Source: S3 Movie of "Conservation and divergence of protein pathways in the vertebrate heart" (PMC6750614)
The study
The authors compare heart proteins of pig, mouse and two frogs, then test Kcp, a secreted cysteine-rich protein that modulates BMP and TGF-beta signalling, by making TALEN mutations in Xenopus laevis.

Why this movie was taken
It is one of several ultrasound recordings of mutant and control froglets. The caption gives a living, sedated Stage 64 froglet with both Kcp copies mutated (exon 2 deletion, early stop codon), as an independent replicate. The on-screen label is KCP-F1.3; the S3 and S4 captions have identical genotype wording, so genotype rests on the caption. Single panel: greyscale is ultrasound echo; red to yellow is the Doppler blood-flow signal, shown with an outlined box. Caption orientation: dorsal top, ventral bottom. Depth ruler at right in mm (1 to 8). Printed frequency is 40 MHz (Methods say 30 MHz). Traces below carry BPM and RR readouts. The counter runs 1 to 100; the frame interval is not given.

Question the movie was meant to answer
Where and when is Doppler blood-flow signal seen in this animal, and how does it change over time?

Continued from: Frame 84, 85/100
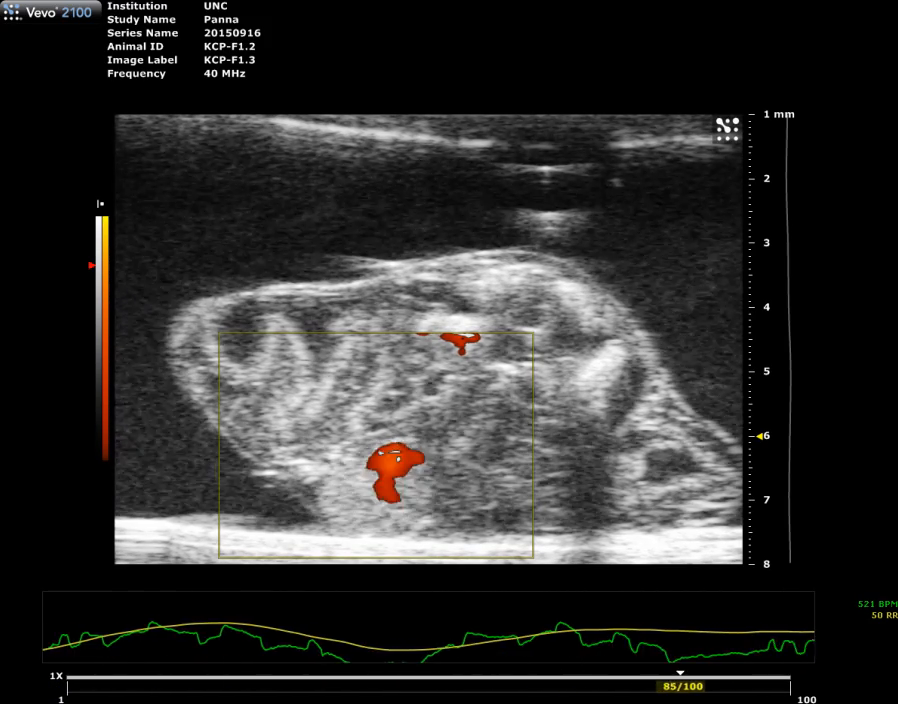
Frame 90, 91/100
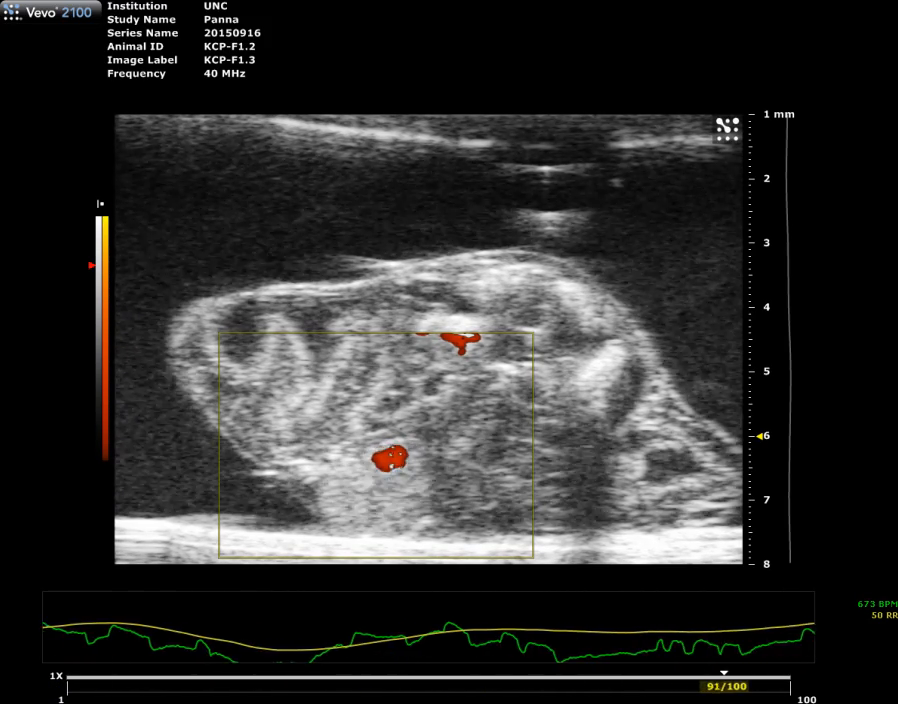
The heart ends its seventh surge abruptly and settles into the quiet phase. At clock 86 the continuous flow has already broken into a core, a small patch near 6.8 mm and a speck near 7 mm. By 87 the deep flow is gone, and from 88 to 91 the core holds at about 0.4 to 0.45 mm tall with a weaker Doppler signal than at 86. The peak therefore fell at 84 to 85, and flow again collapses faster than it built.

The trailing patches lie about where the early ones did at 79 to 80. Those depths may therefore just be where deep blood is easiest to detect, so their position is weaker evidence for an atrial source than I suggested. The gap in deep flow before the surge remains the better support for two steps.

The BPM readout jumps from 521 to 673 during this pause, still unrelated to the beat, and the dorsal signal is unchanged. On the 13-to-14-count rhythm, early deep flow is due at about 92 to 93.

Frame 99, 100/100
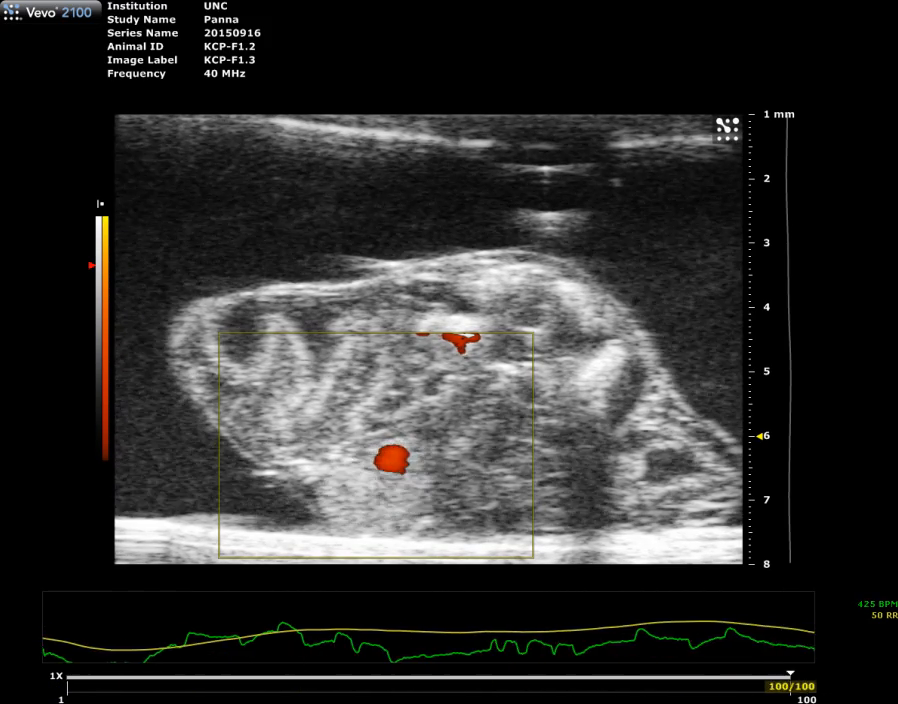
The heart drives an eighth beat on schedule and returns to its quiet phase as the recording ends. Early deep flow appears at clock 92, as predicted, as a patch near 6.8 mm, joined by a second near 7 mm by 94. Both patches have gone at 95 and 96, when the core has grown to about 6.7 mm. Continuous flow reaches about 7 mm at 97, tapers at 98 to 99, and only the core remains at 100.

Early flow has now vanished before the surge in six successive beats, the third to the eighth, so two steps per cycle look reproducible. Atrial then ventricular contraction remains a plausible but unproven cause.

Onsets from 11 to 92 and full-depth flow from 3 to 97 both average about 13.4 to 13.5 counts, and the echo-rich tissue around the core has kept moving at that pace, so this mutant's heart keeps a regular rhythm throughout. The BPM readout falls from 673 to 425 regardless, and the dorsal signal never follows the beat. Pulsatile flow therefore persists without normal Kcp, if the caption's genotype is right, but valve competence and any difference from controls cannot be judged here.

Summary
The froglet's heart drives blood in regular pulses through one ventral site. In frogs generally, two atria fill a single ventricle, which ejects through a valved outflow tract; endocardial cushions form such valves under BMP and TGF-beta signals, which Kcp modulates. Here, blood stays detectable in a core near 6.4 mm, and each beat extends flow ventrally to about 7 mm. Full-depth flow appears at clocks 3, 16, 30, 43, 57, 70, 84 and 97: eight beats about 13.4 counts apart. The echo-rich tissue around and below the core, from about 6.3 to 7.4 mm, moves at the same pace while gut and neighbouring tissue do not, so it is probably the heart. In six successive beats, brief deep patches (24 to 27, 37 to 40, 51 to 54, 65 to 67, 79 to 81, 92 to 94) vanish before continuous flow joins core and deep region. Flow then collapses within about two to three counts, leaving the core alone (23, 63, 100). Atrial then ventricular contraction could explain this order, but no separate chamber or valve is resolved. A dorsal signal near 4.5 mm never follows the beat.

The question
The movie answers partly. Within the Doppler box, pulsatile flow is seen only at the ventral site, from about 6.2 to 7 mm: a core is present throughout, and deeper flow comes and goes with each beat. Frames labelled 3, 16, 31, 57, 84 and 97 on the clock show full extent; 10, 23, 63, 78 and 100 show the core alone; 25, 39, 66, 80 and 94 show early deep patches. The dorsal signal is steady apart from a small enlargement when the froglet shifts at 21 to 23, and is probably artefact. Heart rate, flow direction, chamber identity and valve leak cannot be read, because the frame interval is missing, the BPM readout (about 300 to 670) ignores the flow, and the scale is single-hue. The wild-type recording (S2) shows a broader patch of flow near the upper body surface in a different section, so it does not show a Kcp effect by comparison. S1 carries the same on-screen animal ID as this movie (KCP-F1.2), so whether they are independent animals rests on the caption.

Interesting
1. Each of the last six beats moves deep blood twice, with a gap before the main surge (28, 41, 55, 68, 82, 95). Atria contract before the ventricle across vertebrates [PMC3439475], so this could be atrial then ventricular contraction, or it could be two phases of filling. I am fairly sure of the order and unsure of the cause. Pulsed-wave Doppler with a true ECG, in mutants and siblings, would test it.

2. Blood in the core remains detectable between beats. Elastic recoil of an outflow vessel, slow filling or leak through a valve could sustain it, as could wall motion, since the surrounding tissue moves with the beat, or frame averaging. Flow signal also never vanishes in the wild-type S2 recording, so persistence alone does not mark the mutant. Directional Doppler at higher frame rate, then valve histology, would separate these.

3. The dorsal signal persists under a strong reflector without pulsing. It could be steady venous flow, but artefact is more likely: strong reflectors can generate false Doppler signal at and just behind them (twinkling) [PMC10147737], and steady signal also hugs bright reflectors in S1 and S4. Moving the box dorsally, changing the beam angle and scanning after heart arrest would decide: true flow should stop, while reflector artefact could remain.

